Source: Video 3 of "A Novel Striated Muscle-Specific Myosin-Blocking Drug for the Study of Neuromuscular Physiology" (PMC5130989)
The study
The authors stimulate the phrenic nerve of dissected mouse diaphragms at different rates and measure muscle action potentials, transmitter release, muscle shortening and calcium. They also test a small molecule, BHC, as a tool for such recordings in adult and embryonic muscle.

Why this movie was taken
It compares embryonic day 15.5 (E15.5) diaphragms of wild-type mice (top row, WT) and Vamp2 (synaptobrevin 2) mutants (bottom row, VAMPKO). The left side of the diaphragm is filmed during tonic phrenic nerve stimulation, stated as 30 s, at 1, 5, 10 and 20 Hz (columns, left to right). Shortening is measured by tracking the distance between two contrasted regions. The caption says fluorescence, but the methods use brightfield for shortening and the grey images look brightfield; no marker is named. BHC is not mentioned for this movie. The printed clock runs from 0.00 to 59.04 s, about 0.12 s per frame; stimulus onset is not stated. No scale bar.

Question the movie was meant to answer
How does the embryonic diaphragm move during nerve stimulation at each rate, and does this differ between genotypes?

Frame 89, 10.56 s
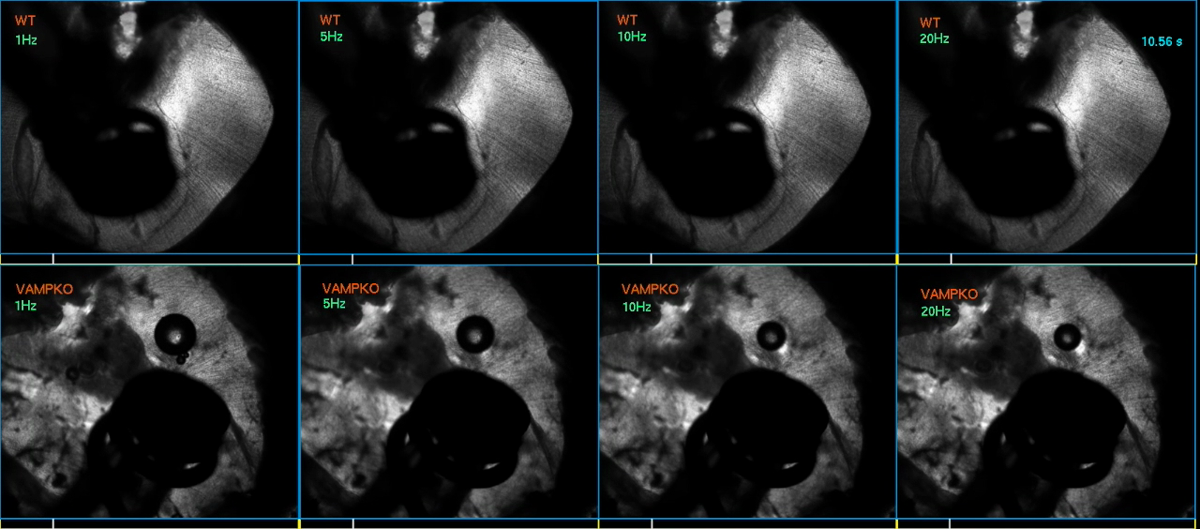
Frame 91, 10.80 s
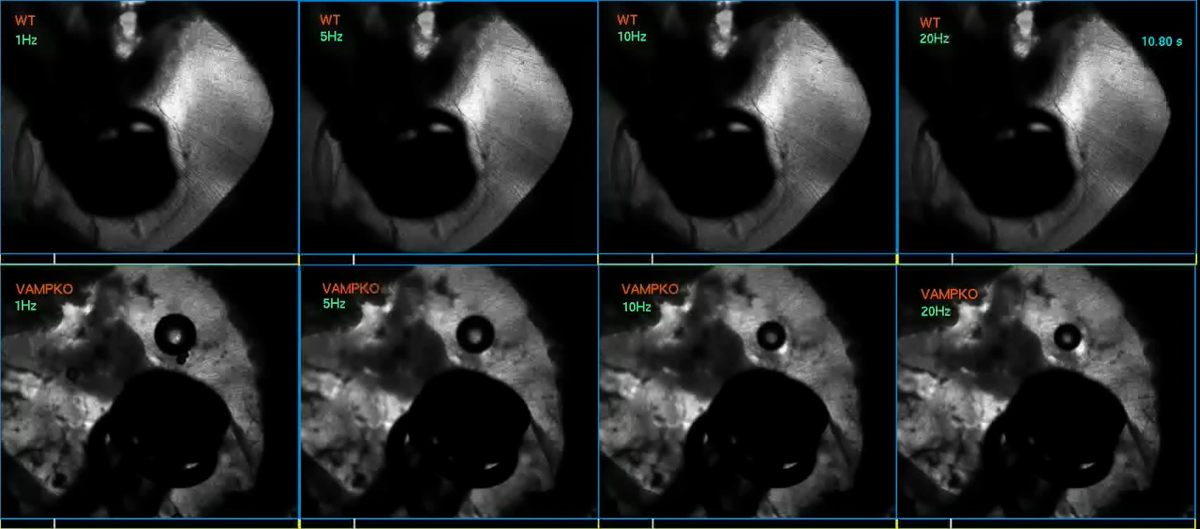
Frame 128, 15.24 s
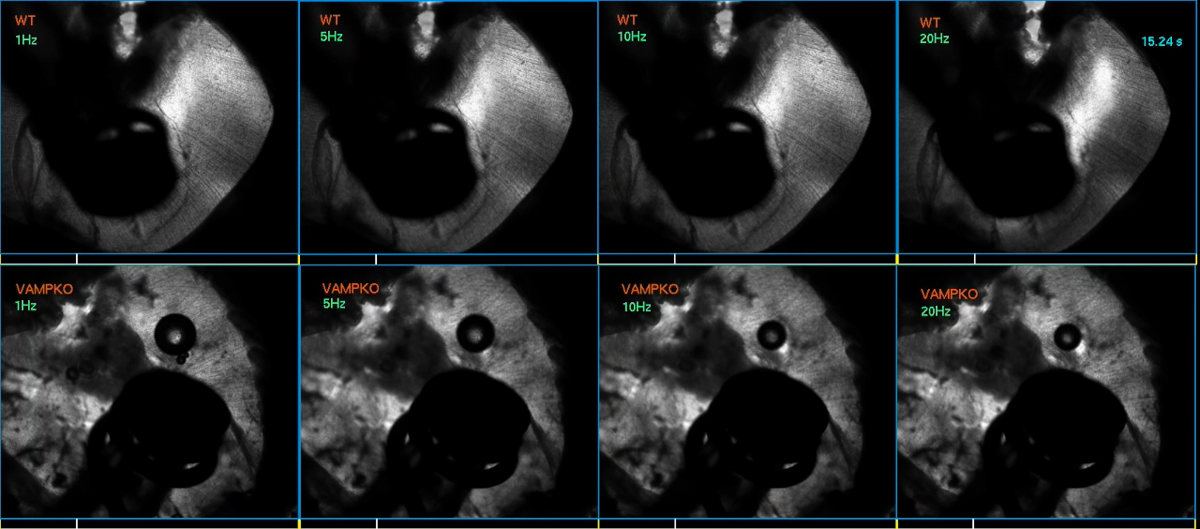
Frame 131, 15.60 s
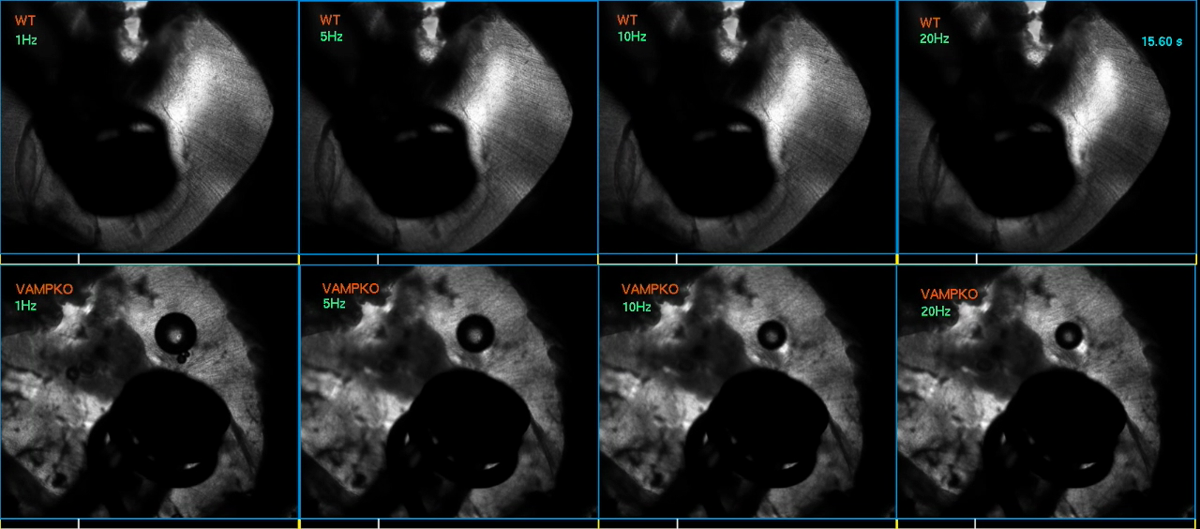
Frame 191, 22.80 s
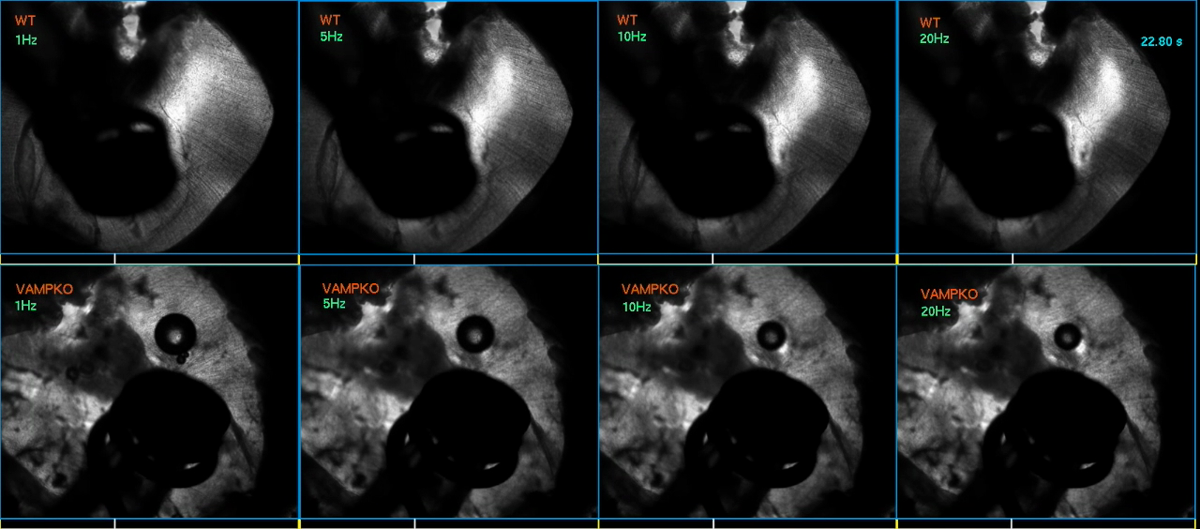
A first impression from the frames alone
Mutant transmission fails on a clock of seconds, not after a set number of impulses. Frames, as tracked in my notes: at 1 Hz the first impulse gives a clear twitch and the next beat is already missed. The 20 Hz strip holds from about 15.4 to 17.6 s (roughly 45 nominal impulses) and is mostly relaxed soon after 19 s. The 5 and 10 Hz responses have largely gone by about 20 s (roughly 25 and 50 nominal impulses). So 5, 10 and 20 Hz fade at similar times despite very different impulse counts, while 1 Hz fails almost at once. Established: a small vesicle pool should run down with impulse number, and closely spaced impulses can facilitate release. Inference: simple depletion, my earlier leading reading, fits poorly. Low release probability rescued briefly by facilitation, or a time-dependent failure such as axon conduction or excitation block, fits better.

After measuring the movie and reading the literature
Mutant muscle fails unlike a fixed impulse budget
In one embryonic diaphragm lacking synaptobrevin 2, filmed once at each rate, the first response to nerve stimulation was about equal at every rate, but at 1 per second the next response was already missing while at 10 and 20 per second contraction held for two to three seconds; why is untested.

The tests that would settle the cause, endplate and nerve recordings at each rate, cannot be run on this movie, and it shows one mutant preparation with one train per rate. What follows is about that preparation.

A diaphragm without synaptobrevin 2 still twitches when its nerve is stimulated, but only in one strip and only briefly. Motion tracking with an intensity check resolves this far above noise. Bumps every 3.6 s are compression artefacts.

The first response is about equal in 4 of 4 trains (0.37-0.40). At 1 Hz only 6 of 29 expected beats produce a whole-strip twitch: beat 2 is missing, beat 3 returns, and later ones are sparse and smaller. The wild type answers 33 of 33. At 20 Hz contraction holds and then falls, half gone at 2.4 s or about 48 nominal impulses; at 10 Hz at 2.9 s or about 29. One fixed budget of impulses cannot explain this.

The 'clock of seconds' fares less well. At 5 Hz half is lost in 0.5 s, then a low ragged response lasts to about 4 s. Half-times are therefore constant in neither seconds nor impulses; only the late loss, about 3 to 5 s after onset, is similar. Failure is not final either, as brief contractions return within the train.

Cause is untested. Weak release helped by closely spaced impulses is slightly favoured: in the paper's mutant fibre I count 17 spikes in 27 pulses, and each of the 10 failures carries a subthreshold potential. Against this, beat 2 is lost in 5 of 5 sub-regions and the 10 and 20 Hz falls are nearly simultaneous across them, as if a shared input dropped out; that fibre also transmitted 9 of its first 10 pulses, the strip 3. Twitch fusion makes high rates look more secure than they may be. Some late 1 Hz twitches could be spontaneous: they miss the wild-type period and fit a free one only weakly (p = 0.05).

The paper already reports prompt 1 Hz failure and plots the short 10 and 20 Hz dips. A review describes lowered release without the sister protein VAMP1; its source was not available. Two movies without mutants show no early collapse up to 20 Hz. What remains new is the comparison between rates, a hint worth recording electrically, not a timing rule.

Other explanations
1. Shared upstream failure: stimulus not capturing the nerve, or conduction/excitation block in a few axons. About 35% (raised). For: strip-wide loss and return of beats, near-simultaneous falls in 5 of 5 sub-regions, abrupt 20 Hz drop 0.98-0.67-0.49 in 0.24 s. Against: 10 of 10 failures in the Fig 7C fibre carry a potential (another preparation, in BHC); WT follows 33 of 33 beats. No nerve recording.
2. Depletion by impulse number alone. About 8%. Against: half-times of about 2-3, 29 and 48 impulses, one at 1 Hz, and beat 3 after a missed beat 2. Depletion with timed refill seen through a threshold is not excluded for the later fade.
3. Spontaneous twitches taken for evoked ones. About 7% overall, more for the sparse late 1 Hz events. For: Video 4's caption describes spontaneous activity after nerve severance; mutant 1 Hz events do not fit the WT period of 0.92 s (rms 0.24 s), and the fit to a free period of 1.02 s is weak (rms 0.08 s, p = 0.05 without the withdrawn event; the earlier 0.013 included it). Against: no events outside the train.
4. Fatigue or slow relaxation. About 5%. Muscle is near rest when beat 2 fails; a slow tail (also in WT) may lengthen the 5-20 Hz decay.
5. Compression, drift, carry-over between trains. Low for the main result: key-frame bumps are identified and first responses are equal. Rate order is only inferred from the shrinking bubble (1335, 1015, 589, 537 dark pixels).

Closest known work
Nearest paper opened: PMC5130989, the source. Same: prompt, intermittent 1 Hz failure in the Vamp2 mutant and brief 10/20 Hz dips. Left as new: the side-by-side comparison of rates in one preparation (equal first responses; 6 of 29 beats at 1 Hz against 2-3 s of held contraction at 10 and 20 Hz; early sag at 5 Hz).
PMC9816800 (review, opened, passages only): says loss of VAMP1 reduces evoked transmission and initial release probability at neuromuscular synapses (citing Liu et al. 2011). Same kind of defect; other gene.
PMC3099018 (Liu 2011): tried, not in the open collection. Schoch 2001: not opened. A recalled title on removal of all synaptobrevins at neuromuscular synapses was searched and not returned, so prior Vamp2 recordings there remain unchecked.

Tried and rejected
Whole-panel frame difference: dominated by key frames and drift. First dense-flow run gave nothing. Two-box distance: clear at 20 Hz, weak at 10 Hz, did not show 1 and 5 Hz twitches as shortening (5 Hz went the opposite way). First fade script stopped on an error after the flow values; redone as 1 s bins. Locking of 1 Hz events to the WT period failed; locking to a free period is only p = 0.05 once a key-frame event is removed. Linear fit to the progress bar to check the clock failed because the peak finder caught another mark early on; later frames advance evenly. All ten searches used. Video 2 not opened.

